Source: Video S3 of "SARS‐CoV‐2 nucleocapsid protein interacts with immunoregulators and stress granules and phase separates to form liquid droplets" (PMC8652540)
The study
The authors express the viral nucleocapsid protein (NCAP) in A549 human lung carcinoma cells, without virus, and study which host proteins it binds, where it sits in the cell with and without stress, and its physical behaviour.

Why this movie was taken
It is the two-colour member of a set of live films of arsenite-stressed cells. Cells were transfected for 24 h with GFP-NCAP (green) and RFP-G3BP1 (red; G3BP1 is a stress granule protein); overlap of the two colours appears yellow. Single merged view, laser scanning confocal microscope, 60x oil objective, 37 °C. The methods give one image every 1 s for 30 min for this type of film, but the file has 133 frames, so the true interval is uncertain. The arsenite dose and time for this film are not stated (elsewhere 100 µM for 1 h). No clock or scale bar is visible in the frames shown. The last frame is only partly scanned, with most of it black.

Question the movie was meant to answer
How are the green and red signals distributed relative to each other in stressed cells, and does this change over time?

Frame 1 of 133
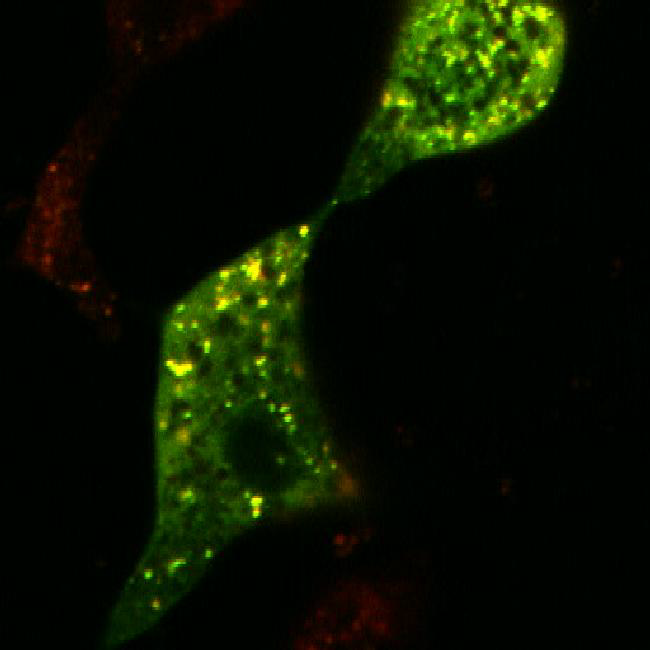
In these A549 lung carcinoma cells, a viral RNA-binding protein shares the cytoplasm with the host's stress granule machinery. In other work, arsenite triggers eIF2α phosphorylation, translation initiation stalls, and mRNA released from ribosomes condenses with G3BP1 into granules that exchange molecules with the cytosol. NCAP also binds RNA and binds G3BP1 directly; in arsenite-treated U2OS cells it joins stress granules at low or moderate levels but impairs them at high levels (PMC11044841). The film tests where the two proteins sit here, and whether that holds over time.

Condensation is already well advanced. In the central cell, NCAP fills the cytoplasm, is largely excluded from the nucleus, and concentrates in many foci, most of which also contain G3BP1. Composition varies: some small foci beside the nucleus look NCAP-rich, while a few patches, including one at a cell corner, are dominated by G3BP1. Round cytoplasmic voids that exclude NCAP are probably vacuoles or lipid droplets. The rounder cell is more crowded with NCAP and shared foci. It is joined to the central cell by a thin bridge, and a small focus carrying both proteins sits in the bridge where it widens into the rounder cell. Neighbours with little or no NCAP show faint, grainy G3BP1-channel signal, perhaps from low expression.

Without a pre-stress frame, arsenite cannot be separated from overexpression: G3BP1 alone can seed granules, and NCAP alone forms condensates that recruit G3BP1 (PMC7820290). Overlap at this resolution does not prove binding.

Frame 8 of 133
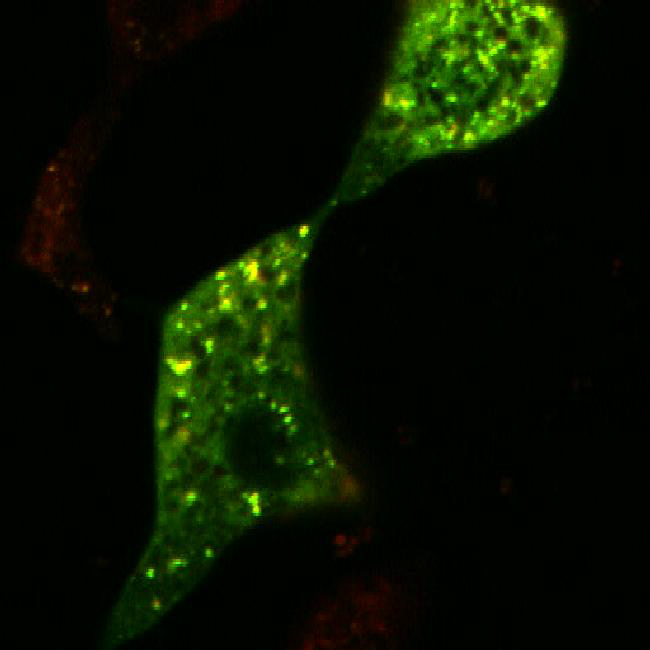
The shared NCAP–G3BP1 condensates behave as persistent bodies held in a crowded cytoplasm. Most foci in the central cell can be followed one by one: the granule at the base of the bridge, the cluster under the nucleus and the row beside it all keep their places, with only small displacements, probably local jostling or limited transport. The irregular cluster at the cell's outer edge becomes more compact, and the foci around a void in the rounder cell are rearranged. Neighbouring granules shifting or moving through the focal plane could explain both, so neither proves fusion.

G3BP1 signal weakens relative to NCAP, making the foci look more NCAP-rich. It also fades in neighbours with little NCAP and in the diffuse cytoplasm, so RFP photobleaching is the likelier cause; G3BP1 leaving the granules would not dim every cell together. From here, colour balance is a poor guide to composition, whereas position and co-persistence remain informative.

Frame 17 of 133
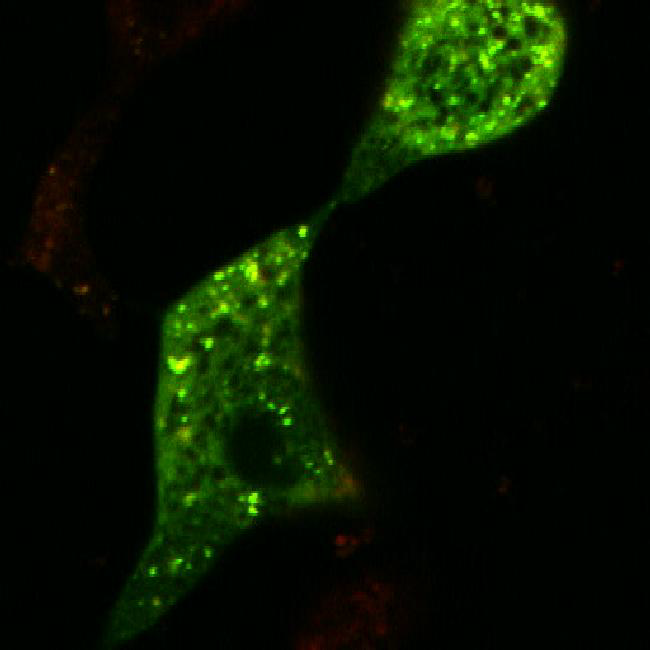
The condensates have reached a near-steady arrangement: NCAP keeps a large diffuse pool between the foci, with no clear sign that it drains into them or that the foci dissolve. The row beside the nucleus, the cluster beneath it and the granule at the bridge all hold their places. The cluster under the nucleus stays lobed and the one at the outer edge ends as a crescent, so neither rounds up as a freely flowing droplet would. They may be viscous, made of separate granules touching, or moulded around a vesicle; the coarse sampling and uncertain interval cannot decide.

Smaller foci in the upper cytoplasm and around the voids of the rounder cell shift more, probably pushed by organelles or leaving the focal plane. G3BP1 dims further in every cell, as bleaching predicts. The patch at the cell corner still stands out as NCAP-poor, so its composition probably differs, unless it is a neighbour's thin edge overlapping this cell.

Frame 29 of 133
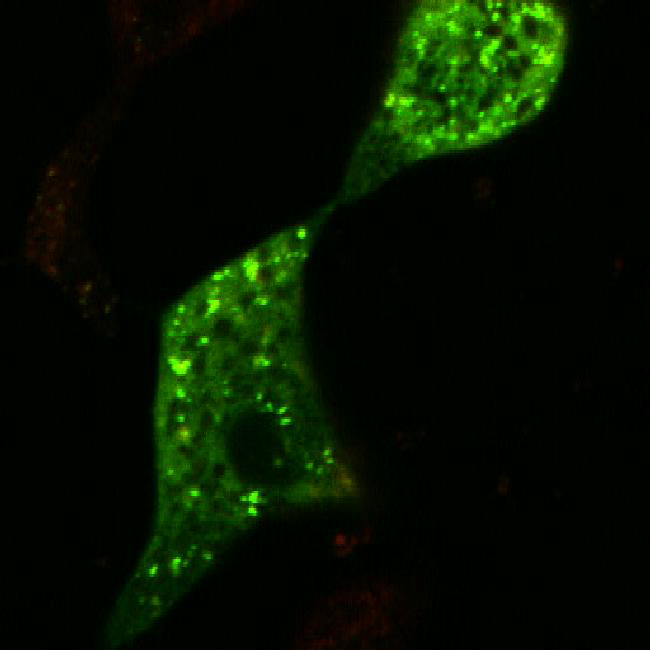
The clearest movement is in the bridge: the small NCAP–G3BP1 focus that sat where the bridge opens into the rounder cell slips toward the central cell. It shifts most of the way between frames 17 and 21, dims as it goes, and is then a faint dot nearer the central cell. Motor-driven transport would fit, as would a bulge of cytoplasm sliding along the neck and carrying the focus with it; a change of shape or depth could account for the dimming.

Elsewhere the condensates stay in place while their outlines and small neighbours rearrange, as expected of granules held in a crowded cytoplasm that organelles keep stirring. The bridge granule, the row beside the nucleus and the cluster beneath it all persist, and NCAP still fills the cytoplasm between them. The outer-edge crescent has become a compact, lobed body, so its crescent shape was not fixed; deformation, slight rotation or regrouping of touching granules could each do this. In the upper cytoplasm, scattered foci now form an elongated cluster, without clear evidence of fusion. In the rounder cell, NCAP-rich material curves around a void, which suggests that organelles help mould these assemblies.

G3BP1 signal fades further, consistent with bleaching, but a small NCAP-poor spot beside the large upper granule persists. It could be a lysosome, where acid would dim GFP more than RFP, rather than a distinct stress granule.

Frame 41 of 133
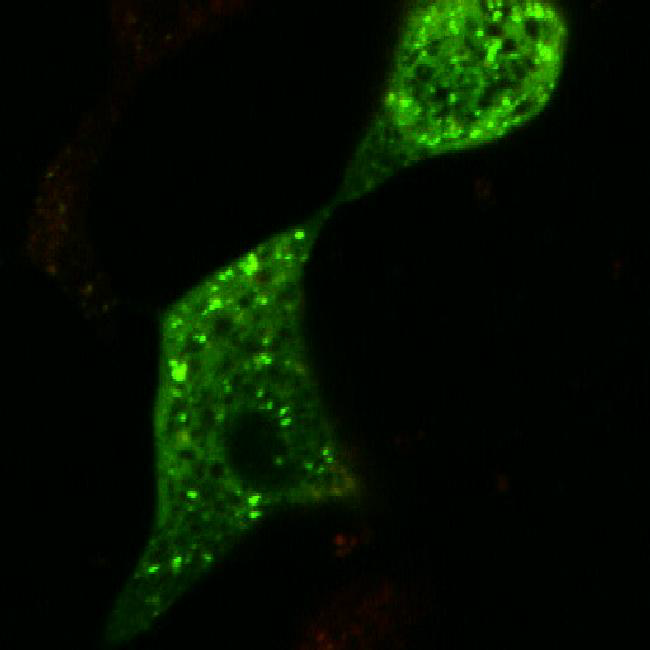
The condensates remain stable, and the cluster beneath the nucleus now looks less like one irregular droplet. A small side focus that had lain against it separates and moves off, leaving two main foci, one above the other, which favours the earlier option of separate granules touching. A tilt or focus change could also contribute, so fission is not established. The outer-edge body barely shifts but is still lobed, so its parts have not relaxed into a sphere.

The row beside the nucleus moves little, and the bridge granule shifts only slightly back toward the cell body. The faint focus within the bridge edges a little farther toward the central cell and becomes hard to tell from the dilute NCAP around it. The larger foci stay out of the bridge, perhaps because the narrow neck or local cytoskeleton restrains them. In the rounder cell, the NCAP-rich curve straightens as the neighbouring voids rearrange, again suggesting that organelles shape these assemblies.

G3BP1 signal keeps fading, in neighbours too. The NCAP-poor spot beside the large upper granule is now a dim area that excludes NCAP, which fits a vesicle somewhat better than a stress granule.

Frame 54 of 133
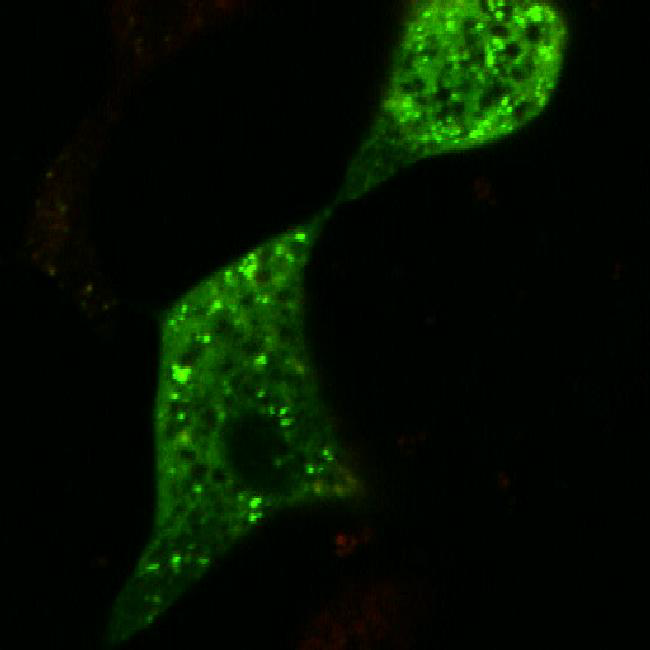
The condensates persist as individual bodies while the cytoplasm remodels around them, so the NCAP–G3BP1 assembly shows neither clear net growth nor dissolution. The bridge granule, the row beside the nucleus and the stacked pair beneath it keep their places, and NCAP still fills the space between them. The outer-edge body stays in position and looks somewhat more compact, but remains irregular; its slow, partial shape change fits viscous material or touching granules better than a fast-relaxing droplet.

Smaller assemblies are less constant. The large upper granule gives way to a looser group of foci beside the NCAP-poor vesicle, and a focus on the tail side of the nucleus dims. Loss of material is possible, but regrouping or a move out of the focal plane is as likely. In the rounder cell, foci again shift around the voids.

The G3BP1-channel signal is now near its lowest, yet in the central cell it still concentrates in the NCAP foci, at roughly 2.5 times the nearby cytoplasm as at the start. The outer-edge body remains among the brightest. The loss of overlap is therefore mostly a matter of overall brightness: G3BP1 fluorescence fades in granules and cytoplasm together, with no sign that the granules empty first.

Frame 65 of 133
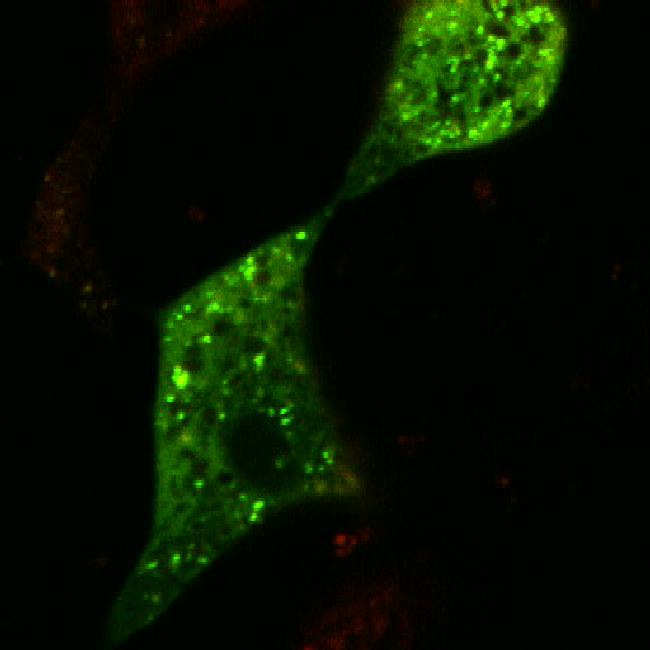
The NCAP assemblies hold their arrangement while the G3BP1-channel signal recovers. From about frame 55 to 61 it rises about 1.7- to 2-fold in both NCAP-rich cells and in the neighbours with little NCAP, and rises in the material lying between cells, while NCAP brightness hardly changes. Such a shared rise in one channel points to a change in that channel's laser or detector. G3BP1 entering granules would not brighten every cell, and a focus shift should have changed NCAP as well. The decline resumes straight afterwards, so bleaching remains the best account of the fading. With the signal back, G3BP1 is again easily seen in the NCAP foci, the cell corner is still relatively NCAP-poor, and the vesicle beside the upper foci again shows a G3BP1-channel tint inside. That tint is no brighter than the cytoplasm around it, so a lysosome is plausible but out-of-focus signal would also fit.

The bridge granule stays put. The row beside the nucleus keeps most of its foci, but the one farthest from the rest fades. The stacked pair now looks more continuous and the outer-edge body more elongated, so neither is progressing toward a sphere; touching granules or viscous material still fit, and fusion is not shown. The faint focus within the bridge is visible again at the central cell's end, about where it had come to rest.

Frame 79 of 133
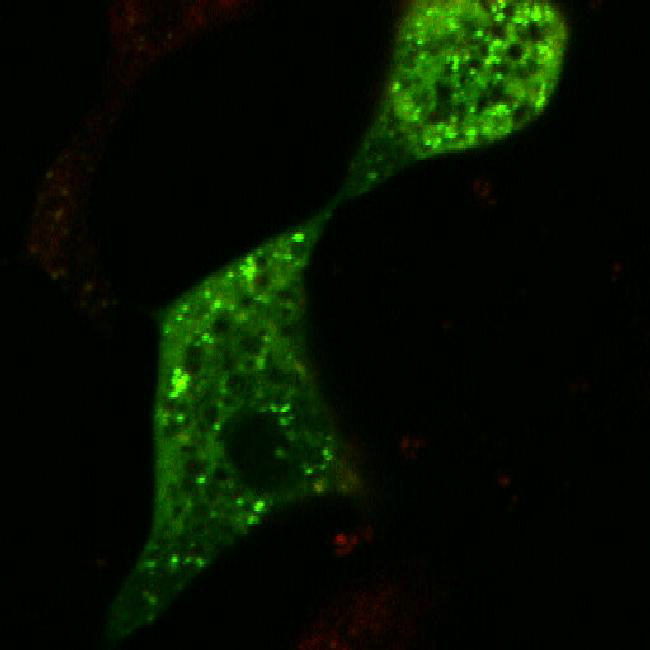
The NCAP assemblies keep turning over locally without any cell-wide shift toward growth or dissolution. The bridge granule, the upper cluster and the outer-edge body persist, the last still lobed and elongated, so it has not relaxed into a sphere. The pair beneath the nucleus has a looser outline with a small focus at its side, again suggesting neighbouring granules rather than one fluid drop. The compact focus above the nucleus, bright at the start, gives way to faint, strung-out material; dispersal or a move out of focus could explain it.

The faint focus in the bridge stays at the central cell's end and is at times hard to distinguish, so its earlier slip along the bridge has not continued into the cell body. In the rounder cell, NCAP-rich material near the lower margin becomes a more rounded patch among the voids, probably foci packed by organelles; fusion is not resolved.

G3BP1-channel signal declines smoothly again, in neighbours too, which fits renewed bleaching better than release from granules: it remains more than twice as strong in the central cell's NCAP foci as in the cytoplasm beside them.

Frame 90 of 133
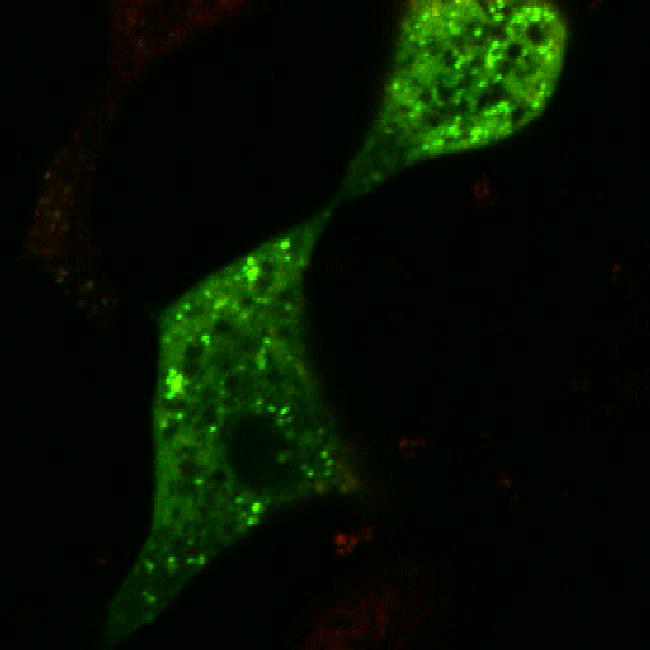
The NCAP assemblies remain mobile at their margins, and one that had seemed anchored now moves. The bridge granule holds its place until about frame 86, then slips a short way into the central cell within about six frames, keeping much the same size and brightness. A void lies against it just beforehand and the granule slides around its edge, so a vesicle may have pushed it; release from a cytoskeletal tether or short motor-driven transport would also fit. It moves away from the neck, and the faint focus within the bridge stays at the central cell's end.

In the rounder cell, voids near the far margin become better defined and NCAP-rich material outlines them, while the rounded patch at the lower margin spreads into a band. This reversal argues against that patch being a newly fused droplet, and supports packing by organelles.

The upper cluster, outer-edge body and perinuclear foci persist, but a focus on the tail side of the nucleus fades, by dispersal or leaving focus. G3BP1-channel signal is weak but still concentrated in the NCAP foci of the central cell, and the cell corner is still relatively NCAP-poor.

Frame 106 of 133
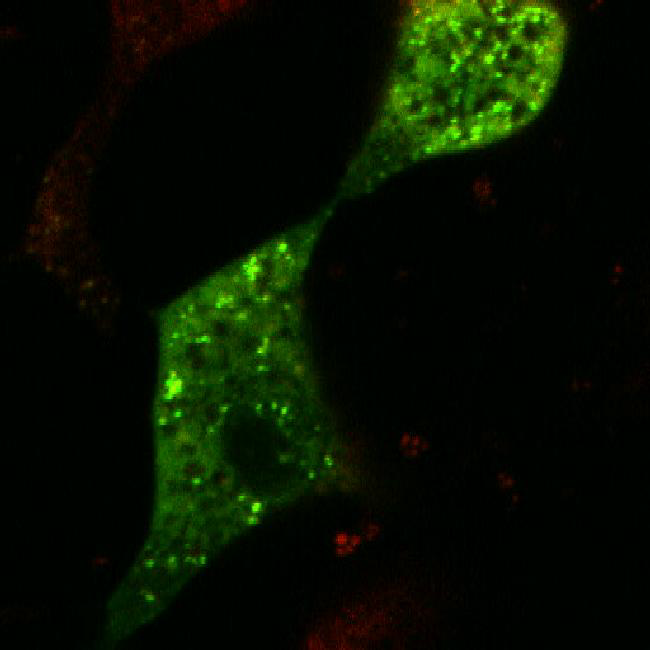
The NCAP assemblies keep their overall layout, with only local turnover. The bridge granule stays at the spot it retreated to, so that move was a single short displacement rather than sustained transport. The faint focus on the central cell's side of the neck also stays almost still, with no further crossing. The outer-edge body and the pair beneath the nucleus persist without rounding up, while several foci between the nucleus and the cell corner fade. The corner patch becomes more diffuse too, so this thin margin may be thinning or leaving focus, although local dispersal remains possible.

G3BP1-channel signal stays low and then rises about 1.5- to 1.7-fold at frames 99 to 103, together in both NCAP-rich cells, in neighbours and in material outside the cells, while NCAP in the two cells does not change. This second shared step again argues for a change in that channel's laser or detector over G3BP1 recruitment. Neighbours at the field's edge have lost less signal than the NCAP-rich cells, so part of theirs may be autofluorescence. Two NCAP-poor voids near the nucleus now carry the channel's tint, compatible with lysosomes, though the label cannot identify them.

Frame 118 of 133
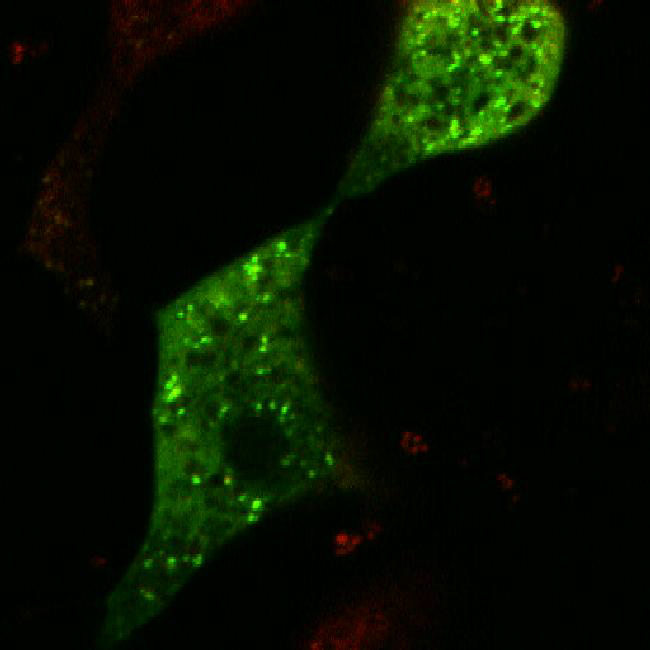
The NCAP assemblies stay in a near-steady state: their contents shift locally, but the foci neither coarsen into fewer large bodies nor dissolve into the diffuse NCAP pool around them. The bridge granule, the perinuclear row and the pair beneath the nucleus hold their places, and the focus in the neck is still there and slightly clearer, so it is probably held rather than in transit. The outer-edge body looks looser and more divided, which again favours touching granules over one fluid droplet. A focus in the upper cytoplasm fades into a diffuse patch while others nearby sharpen, and the focus on the tail side of the nucleus that had faded is bright again; regrouping or slight movement in depth explains this better than general disassembly.

The clearest new event is beside the nucleus, at the edge of a dark void. A spot dominated by G3BP1-channel signal sharpens there from about frame 108, and NCAP then rises until the spot carries both strongly. A G3BP1-rich granule gaining NCAP would fit, as would a mixed granule moving into focus against a vesicle. The rise in NCAP makes a lysosome, where acid should dim GFP, less likely. Stress granules are known to form on damaged endolysosomes (PMC10686833), but nothing here reports damage. This spot brightens while G3BP1-channel signal dips in cells and neighbours alike, so the dip does not indicate general release from granules.

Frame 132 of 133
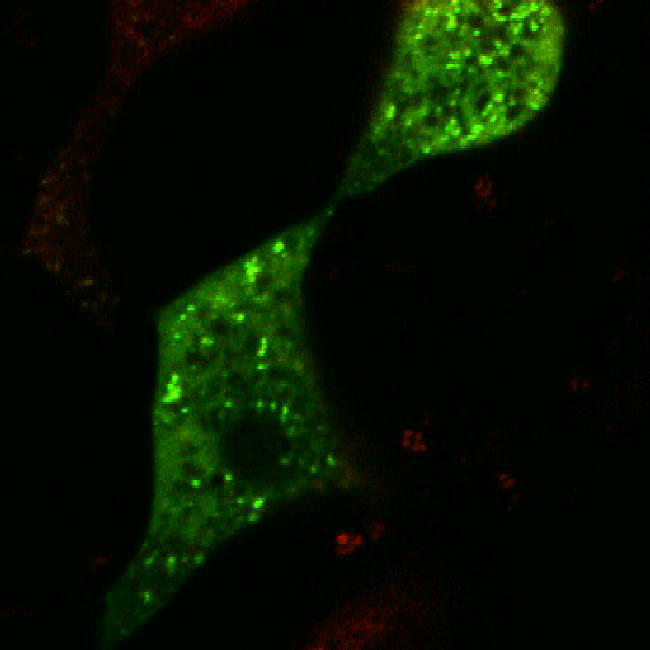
The NCAP assemblies end the film much as they began, as long-lived foci within an undepleted NCAP pool. In the rounder cell, one focus becomes prominent at the margin just above the taper to the bridge, carries both signals while brightest, then dims slightly. It could have formed there, but arrival from a neighbouring region or focal plane is more likely, given how crowded this cytoplasm is. It does not enter the taper, and the dot in the neck stays put.

The bridge granule has lost its small side foci and looks more compact, while the curved mid-cytoplasmic cluster straightens into a short rod. Neither requires fusion, and the rod again suggests aligned granules or viscous material rather than a relaxing drop. The spot beside the nucleus gains further NCAP relative to G3BP1 and shifts slightly around its neighbouring void, which favours a granule against a vesicle over a lysosome.

G3BP1-channel signal dips in neighbours too, as bleaching predicts. In the central cell's NCAP foci it is still about 2.3 times the level of the cytoplasm beside them, close to the 2.5 of the first frame. In the rounder cell the ratio has eased from about 2 to 1.7, which could mean slight loss or a growing share of autofluorescence and spillover as RFP bleaches. Co-localisation therefore lasts through the film, although absolute G3BP1 content cannot be read.

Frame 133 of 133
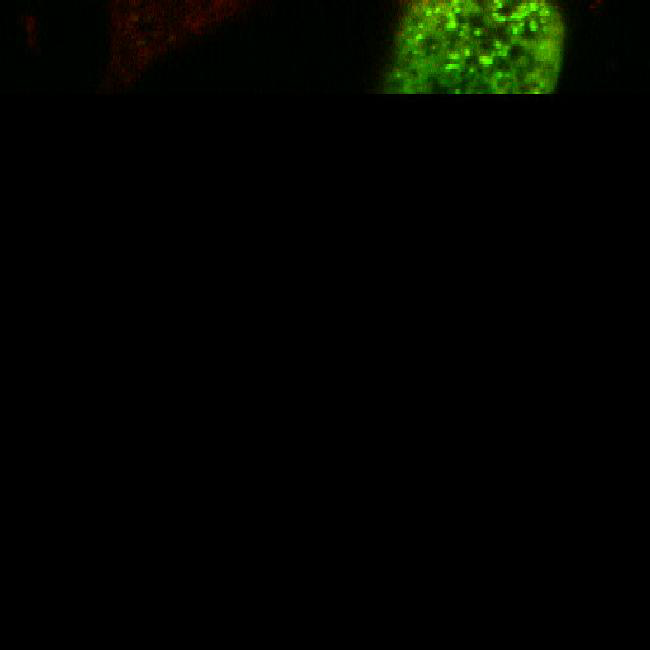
The system shows no new response here: the scan stopped early, so the missing central cell, bridge and lower cells were not imaged, and their absence says nothing about disassembly or death. In the imaged strip of the rounder cell, NCAP keeps its crowded foci, the diffuse pool between them and the voids that exclude it. Several of the brightest foci can be matched one to one with the previous frame, with only slight shifts, so these assemblies persist over at least one frame interval. The neighbour at the edge keeps its faint G3BP1-channel signal.

The film therefore closes on long-lived, locally mobile NCAP assemblies that share G3BP1 where its signal is strong enough to judge. Their irregular shapes probably reflect clustered granules or viscous material, but whether molecules exchange with the diffuse pool would need photobleaching recovery measurements.

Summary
In stressed cells, arrested mRNA and G3BP1 typically condense into stress granules, which RNA-binding proteins such as NCAP can join. Here the foci exist from frame 1, so their assembly was not filmed. NCAP fills the cytoplasm, is largely excluded from the nucleus and concentrates in foci, most of them containing G3BP1. Through frame 132, the last complete scan, larger assemblies persist amid an undepleted NCAP pool, and the number of foci stays about the same, while small foci shift, regroup or leave view. Irregular clusters change shape (frames 1, 29, 65 and 106) without steadily rounding up, which suggests touching granules or viscous material. Organelle-like voids probably help arrange them. Three local events stand out: a small shared focus in the intercellular bridge slips toward the central cell (mainly frames 17 to 21), the larger granule near the bridge retreats around a void (about frames 86 to 92), and a shared focus appears beside a void near the nucleus (about frames 108 to 118).

G3BP1-channel signal falls smoothly to about 30 to 40% in the two NCAP-rich cells by frame 53, then steps up in all cells at frames 55 to 61 and 99 to 103, declining again after each step. Frame 133 is incomplete. The film lasts about 2 minutes at 1 s per frame, or 30 minutes at about 14 s per frame.

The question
The movie answers the distribution question well and the change over time partly. NCAP and G3BP1 overlap in most foci, alongside relatively NCAP-rich foci, a diffuse NCAP pool and an NCAP-poor patch at the cell corner. This arrangement lasts: fine-scale correlation of the two signals goes only from 0.89 to 0.83, and G3BP1 signal in the central cell's NCAP foci stays about 2.3 to 2.5 times that of the nearby cytoplasm. In the rounder cell it eases from about 2 to 1.7.

The apparent loss of overlap is therefore mainly RFP bleaching, which dims granules and cytoplasm together. The two steps up brighten every cell in one channel while NCAP barely changes, so they are most likely laser or detector changes, not recruitment or focus drift. Absolute G3BP1 content cannot be read, and a slight loss from the rounder cell's foci cannot be separated from a growing share of autofluorescence or spillover. The paper's single-colour arsenite films show these same cells, so they are not independent controls. Without unstressed or singly transfected cells, the film cannot show arsenite dependence or direct binding.

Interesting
1. A small NCAP spot persists within the otherwise NCAP-poor nuclear area (frames 1, 29, 65, 106 and 132) and carries G3BP1-channel signal too. That favours a cytoplasmic granule above, below or in a fold of the nucleus over nuclear or nucleolar NCAP. Confidence is high that it persists and low for its location. Z-stacks with nuclear-envelope and nucleolar markers would decide.

2. Both strongly NCAP-positive cells share a thin bridge containing dilute NCAP. A small focus with both proteins starts at the rounder cell's end, passes to the central cell's end of the narrowest stretch, dims and stays there; no large focus enters. The cells may be daughters still connected, or separate cells joined by a protrusion, and the focus may be transported or carried by a sliding bulge. Confidence is high for the displacement and low for exchange between the cells. Photoactivating NCAP in one cell, with midbody and tubulin markers, would test this.

3. NCAP-rich material bends and regroups around voids, especially in the rounder cell, and some voids carry G3BP1-channel tint (frames 65 and 106). Beside one void, a G3BP1-dominated spot sharpens and then gains NCAP (frames 108 to 132). Organelles may shape or seed these assemblies, and tinted voids could be lysosomes. Confidence is moderate for the association and low for void identity, and movement into focus could mimic the new spot. Lysosome and lipid-droplet dyes, unlabelled controls for autofluorescence and z-stacks would help.

